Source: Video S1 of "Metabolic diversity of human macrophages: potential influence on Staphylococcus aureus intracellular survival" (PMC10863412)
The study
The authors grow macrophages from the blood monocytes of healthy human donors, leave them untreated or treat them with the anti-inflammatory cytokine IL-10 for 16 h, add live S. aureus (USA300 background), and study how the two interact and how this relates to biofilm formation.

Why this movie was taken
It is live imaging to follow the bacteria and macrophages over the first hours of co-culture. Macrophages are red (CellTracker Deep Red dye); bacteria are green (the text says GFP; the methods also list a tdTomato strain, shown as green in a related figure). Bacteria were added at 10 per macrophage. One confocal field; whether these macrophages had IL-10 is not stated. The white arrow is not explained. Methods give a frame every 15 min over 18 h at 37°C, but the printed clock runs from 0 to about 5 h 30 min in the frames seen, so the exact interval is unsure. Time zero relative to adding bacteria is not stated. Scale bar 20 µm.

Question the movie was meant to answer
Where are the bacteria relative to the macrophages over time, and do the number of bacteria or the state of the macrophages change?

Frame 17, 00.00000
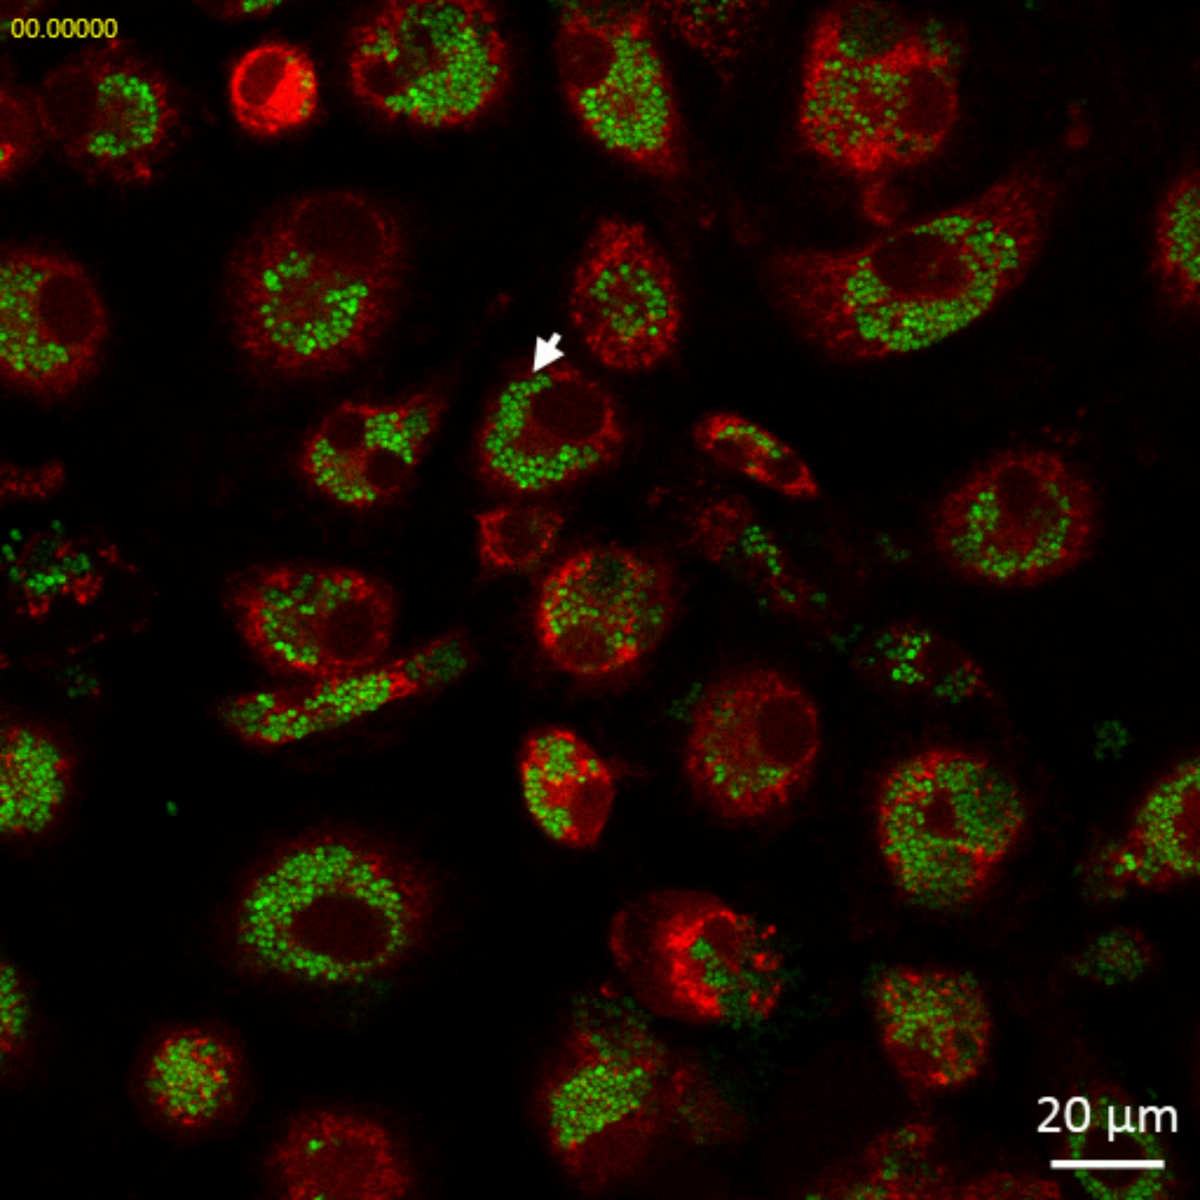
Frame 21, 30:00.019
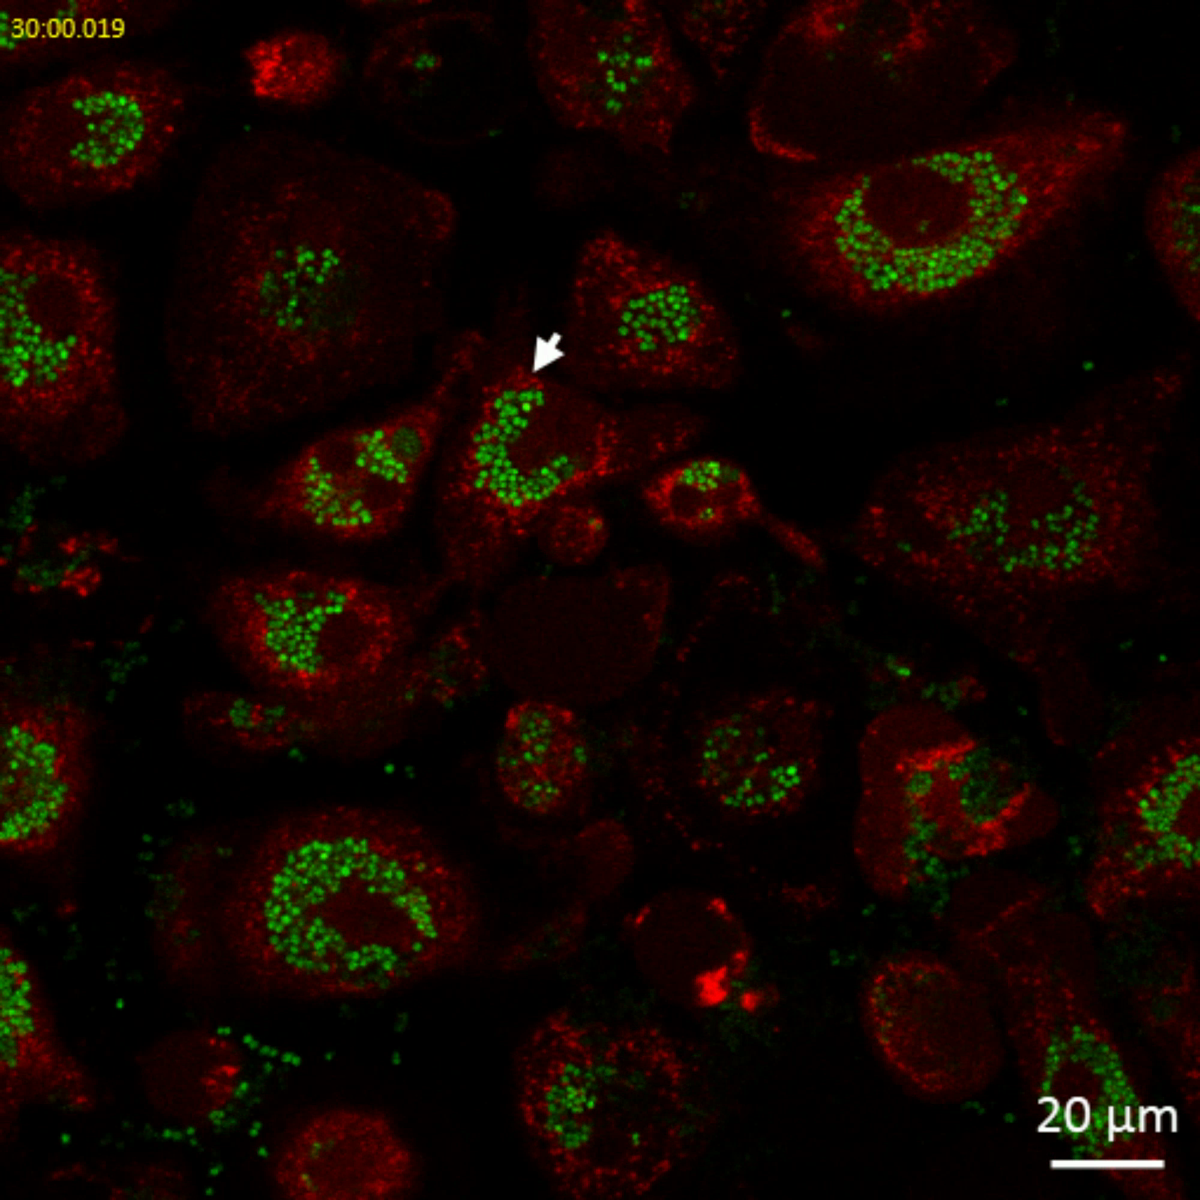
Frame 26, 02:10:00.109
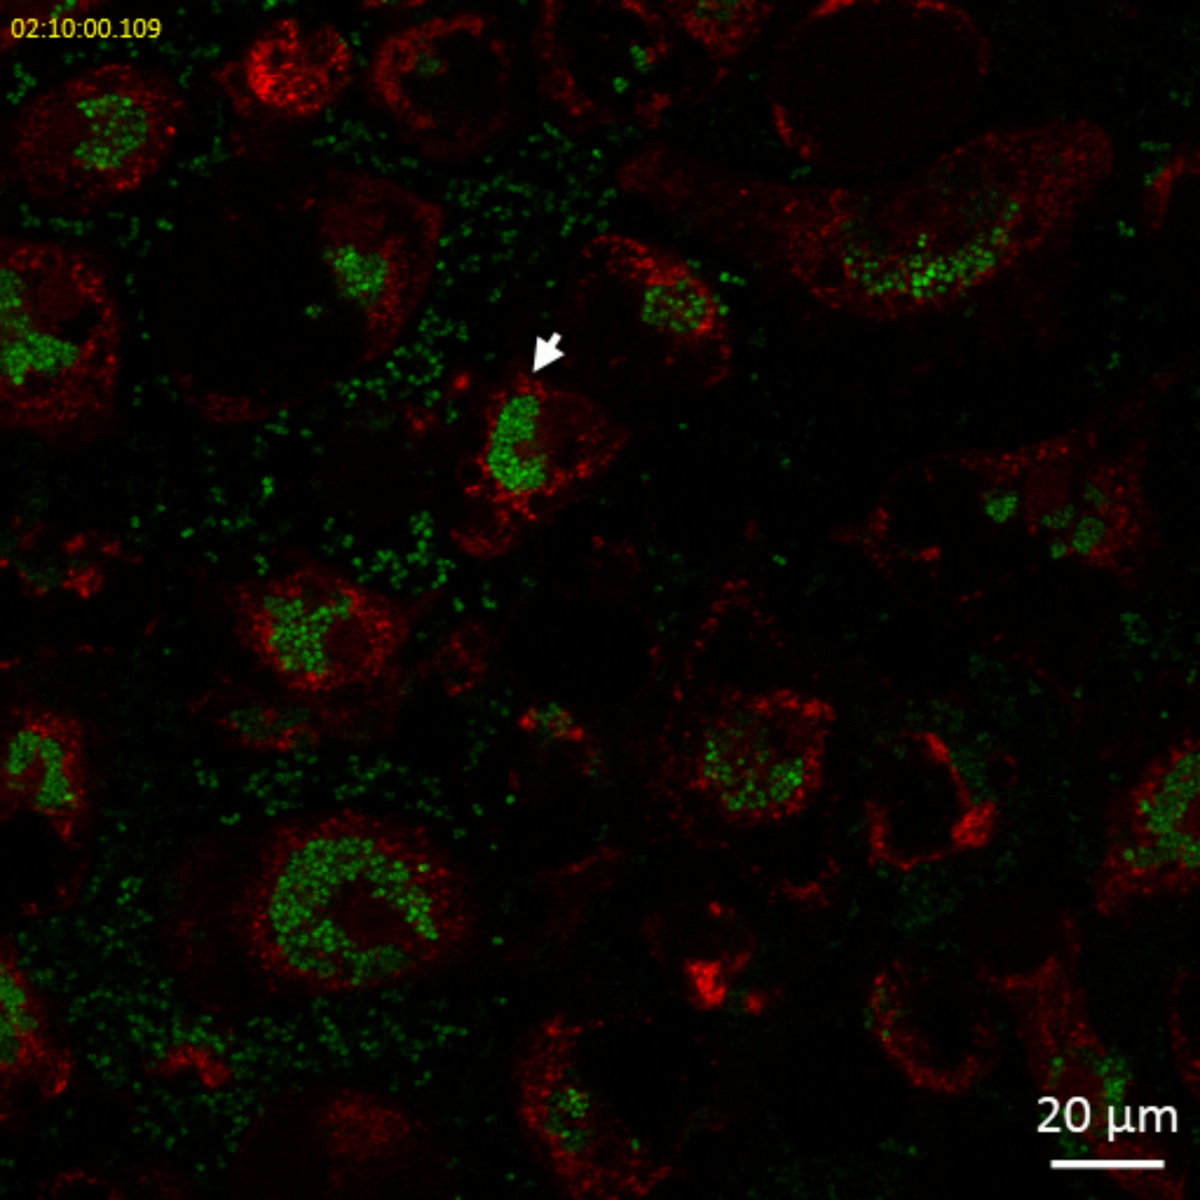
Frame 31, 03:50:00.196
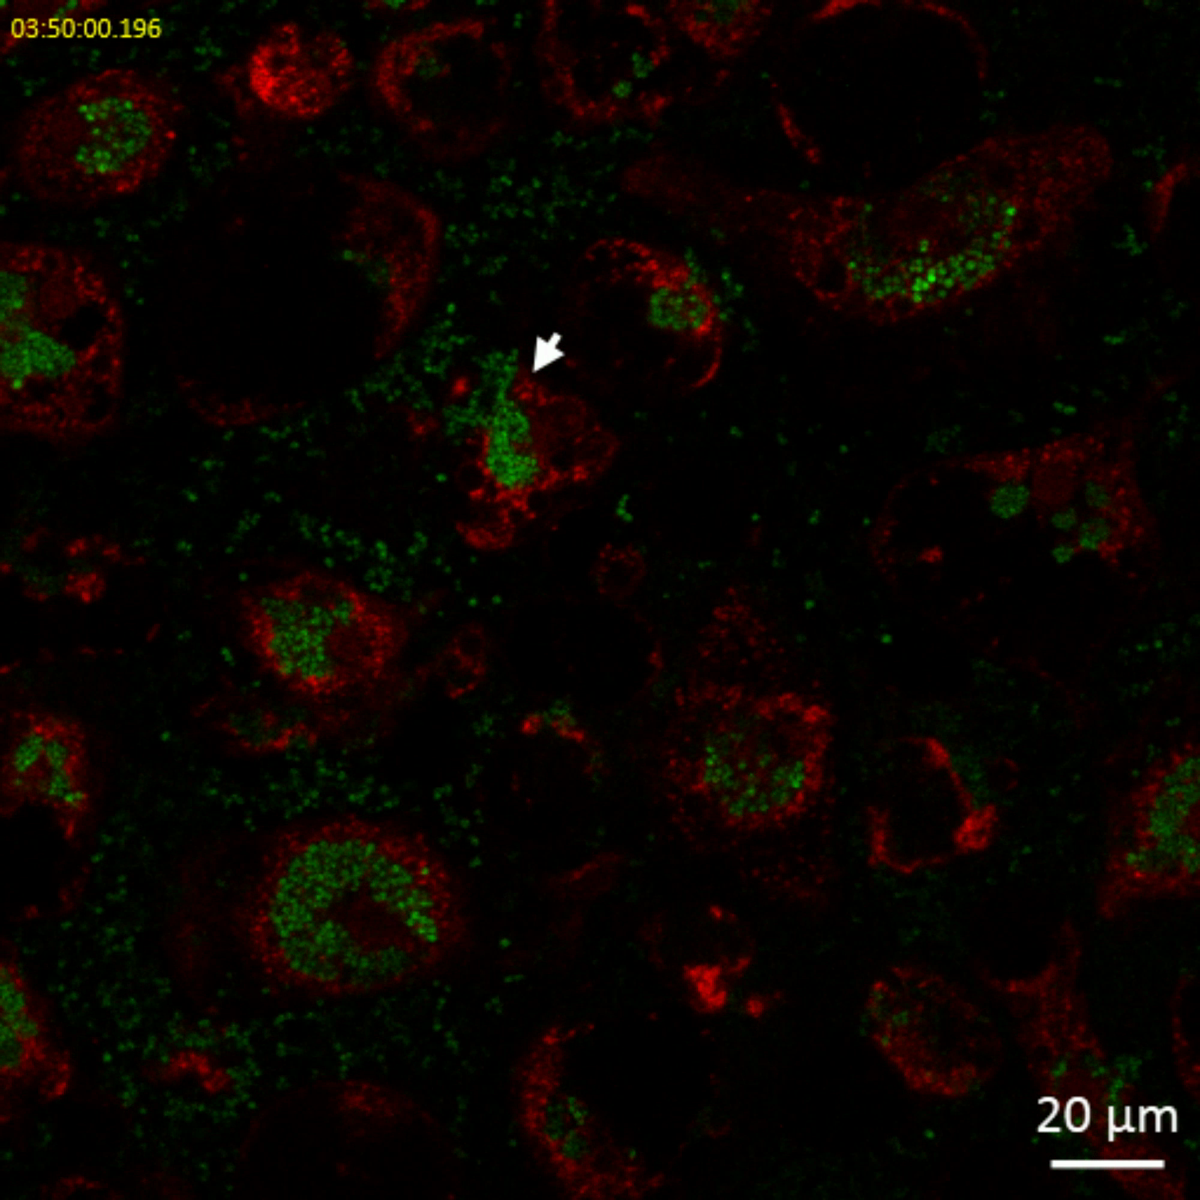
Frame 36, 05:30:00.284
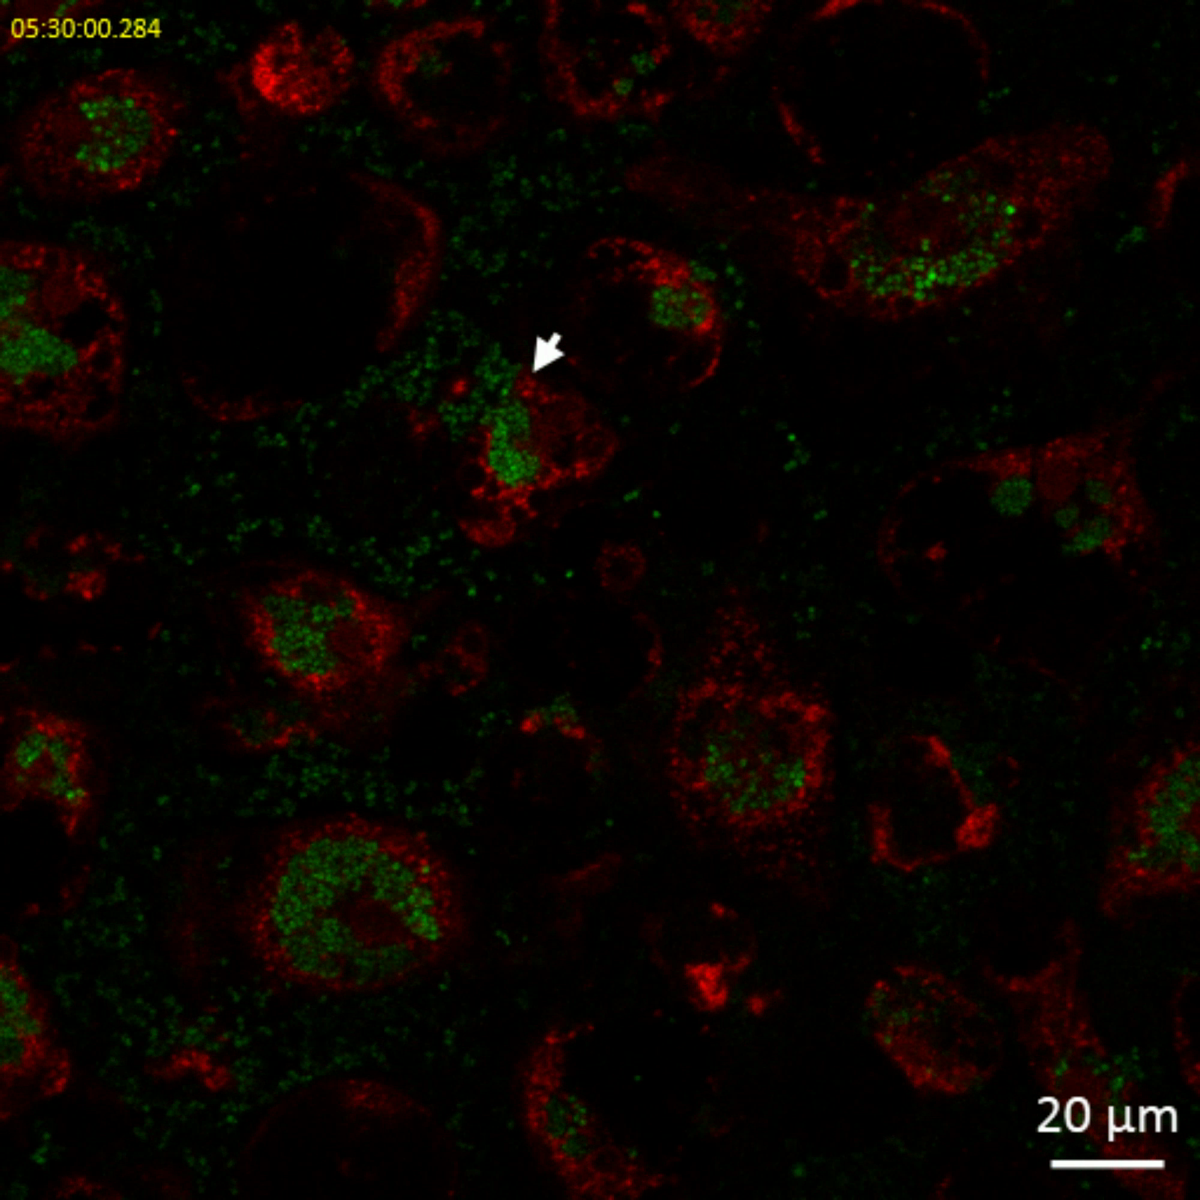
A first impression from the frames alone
Two-step failure: the arrowed host shrinks and loses cytoplasmic dye well before its bacterial compartment opens. Seen: between frames 23 and 26 the arrowed cell loses diffuse dye and shrinks, and its crescent compacts into a bar; cocci pass its upper end only from frames 27-28. The cell below centre becomes motionless yet still confines its cocci to frame 36. Inference: a second barrier (phagosomal membrane, collapsed cytoskeleton, or a bacterial matrix) holds the cocci after plasma-membrane failure and can last from about an hour to several hours. Bacteria inside corpses may then be sheltered and released later than host death assays suggest.

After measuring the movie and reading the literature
Bacteria linger inside some leaking macrophages
In 7 of 22 dying macrophages packed with Staphylococcus aureus, including the arrowed one, the soluble dye was half gone while most of the bacteria were still held inside, whereas in 10 of 22 nearly all bacteria had already left the imaged plane by then.

The tests that would settle this finding, a death dye and a vacuole marker, are absent from the movie, so only the order of dye loss and bacterial exit can be judged.

In the arrowed macrophage the reader's sequence is there. After frame 21 its lower lobe loses dye, 46 to 10 grey levels by frame 26. Between frames 23 and 26 the crescent of cocci packs into a bar: convex hull shrinks 42%, green area only 14%. From frame 27 cocci cross a gap in the granular rim, and pixels in a window there jump from 185 to 706. How long the gap lasts depends on the measure: lobe dye halves about three frames before spill, whole-window dye one frame before, or 20-60 min by the printed clock. The large cell below centre loses perinuclear dye from 40 to 17, freezes, and still holds its cocci at frame 36.

Drift is about a pixel and bound red dye is flat after frame 26, so neither explains the fall at frames 21-26. Spreading at frame 21 contributes, and there is one plane.

The pattern is a minority behaviour. In 22 loaded cells whose dye halves, 7 still keep at least half their green area at that moment, 5 keep 20-50%, and 10 keep less than 20%. In 8 of 22 green halves before dye. Some of those cocci may have moved out of plane.

What holds the cocci is untested. One cell at right hints at a compartment: scattered cocci become smooth balls in an emptied ghost, and the largest widens by half at a fixed threshold, 789 to 1,198 px, while five clusters elsewhere change little. Against growth, that cell's total green area rises only 7% and the ball's summed green does not rise; some defocus is possible. A collapsed scaffold or sticking would explain the arrowed cell as well as a membrane.

The source paper says the arrowed cell lyses and releases bacteria; Figs 1 and 4 show only fixed time points. No delay or retention was found there. The nearest opened result is M. tuberculosis replicating in leaky human macrophages before escape; pyroptotic corpses also lose cytosol but keep lysosomes and nuclei. In S. aureus one opened paper reports the opposite order. This is a new case of a known kind: a real sequence in 7 of 22 cells, with the second barrier and any sheltering still inference.

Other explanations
1. Passive trapping in the collapsed corpse, or cocci sticking together, with no membrane-bound compartment (about 50% as the cause in A; a subtype of the best explanation). For: packing accompanies collapse; spilled cocci remain as a static plume. Against: separate smooth balls, in K only.

2. Dye decline is spreading, thinning or focus change rather than membrane failure (about 20% as the main cause). For: at frame 21 many cells spread and lobes brighten, so early whole-window falls are partly thinning; one plane; no death dye. Against: lobes empty to background, structures freeze and ghosts form.

3. Bleaching or dye efflux (about 5% as the main cause). For: mean red falls from 38 to 20 before frame 21. Against: plateau after frame 26.

4. The plume at A is loose cocci arriving or growing from outside (about 10%). For: many lie to the upper left from frame 23. Against: the plume is continuous with the bar and starts at one gap at frame 27; the legend also says this cell releases bacteria.

5. The 10 fast-loss cells only moved cocci out of plane. Cannot be excluded cell by cell; it would shrink the contrast and hide further retention.

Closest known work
Nearest opened: PMC5350509. M. tuberculosis keeps replicating in propidium-iodide-positive human macrophages that keep their shape, before escape. Same idea with a proper death dye; different bacterium. Left as new here: a similar order for S. aureus in 7 of 22 cells of one movie, without a death dye, and the opposite order in 8 of 22.

PMC10611922 (opened): pyroptotic corpses lose cytosolic dye and protein but retain nucleus, mitochondria and LAMP-1 lysosomes; no bacteria in passages read.

PMC12333996 (opened): S. aureus JE2 in primary human macrophages is phagosome-bound at 10 h, later kills the host and emerges; no membrane-failure-to-exit interval in passages read.

PMC9867732 (opened): time-lapse of S. aureus masses in human macrophages, then lysis; no delay in passages read.

PMC2169301 (opened): S. aureus escapes vacuoles and lyses human macrophages after days; growth in medium preceded propidium entry, the opposite order.

PMC6299164 (opened): replication assay; cites Flannagan 2016 (phagolysosomal replication before death and escape), which I did not open.

PMC5319838 (abstract only): M. tuberculosis growth after macrophage death. Pore-induced intracellular traps: recalled from memory, paper unavailable, a lead only.

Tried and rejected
First cell windows and the B windows of a check were misplaced by about 65 px; redone in a check. By-eye split of 12 retaining against 11 losing cells replaced by the rule-based count in a check (7, 5 and 10 of 22). Autocorrelation width uninformative. Peak counts in B (92 to 141, frames 23-36) rejected as growth, since the adaptive threshold falls; B's cluster area changes only from 8,120 to 8,386 px, frames 27-36. Falling green sum rejected as escape, since loose cocci dim too. K-ball growth not accepted as shown: area rises, but summed green and total K area do not.

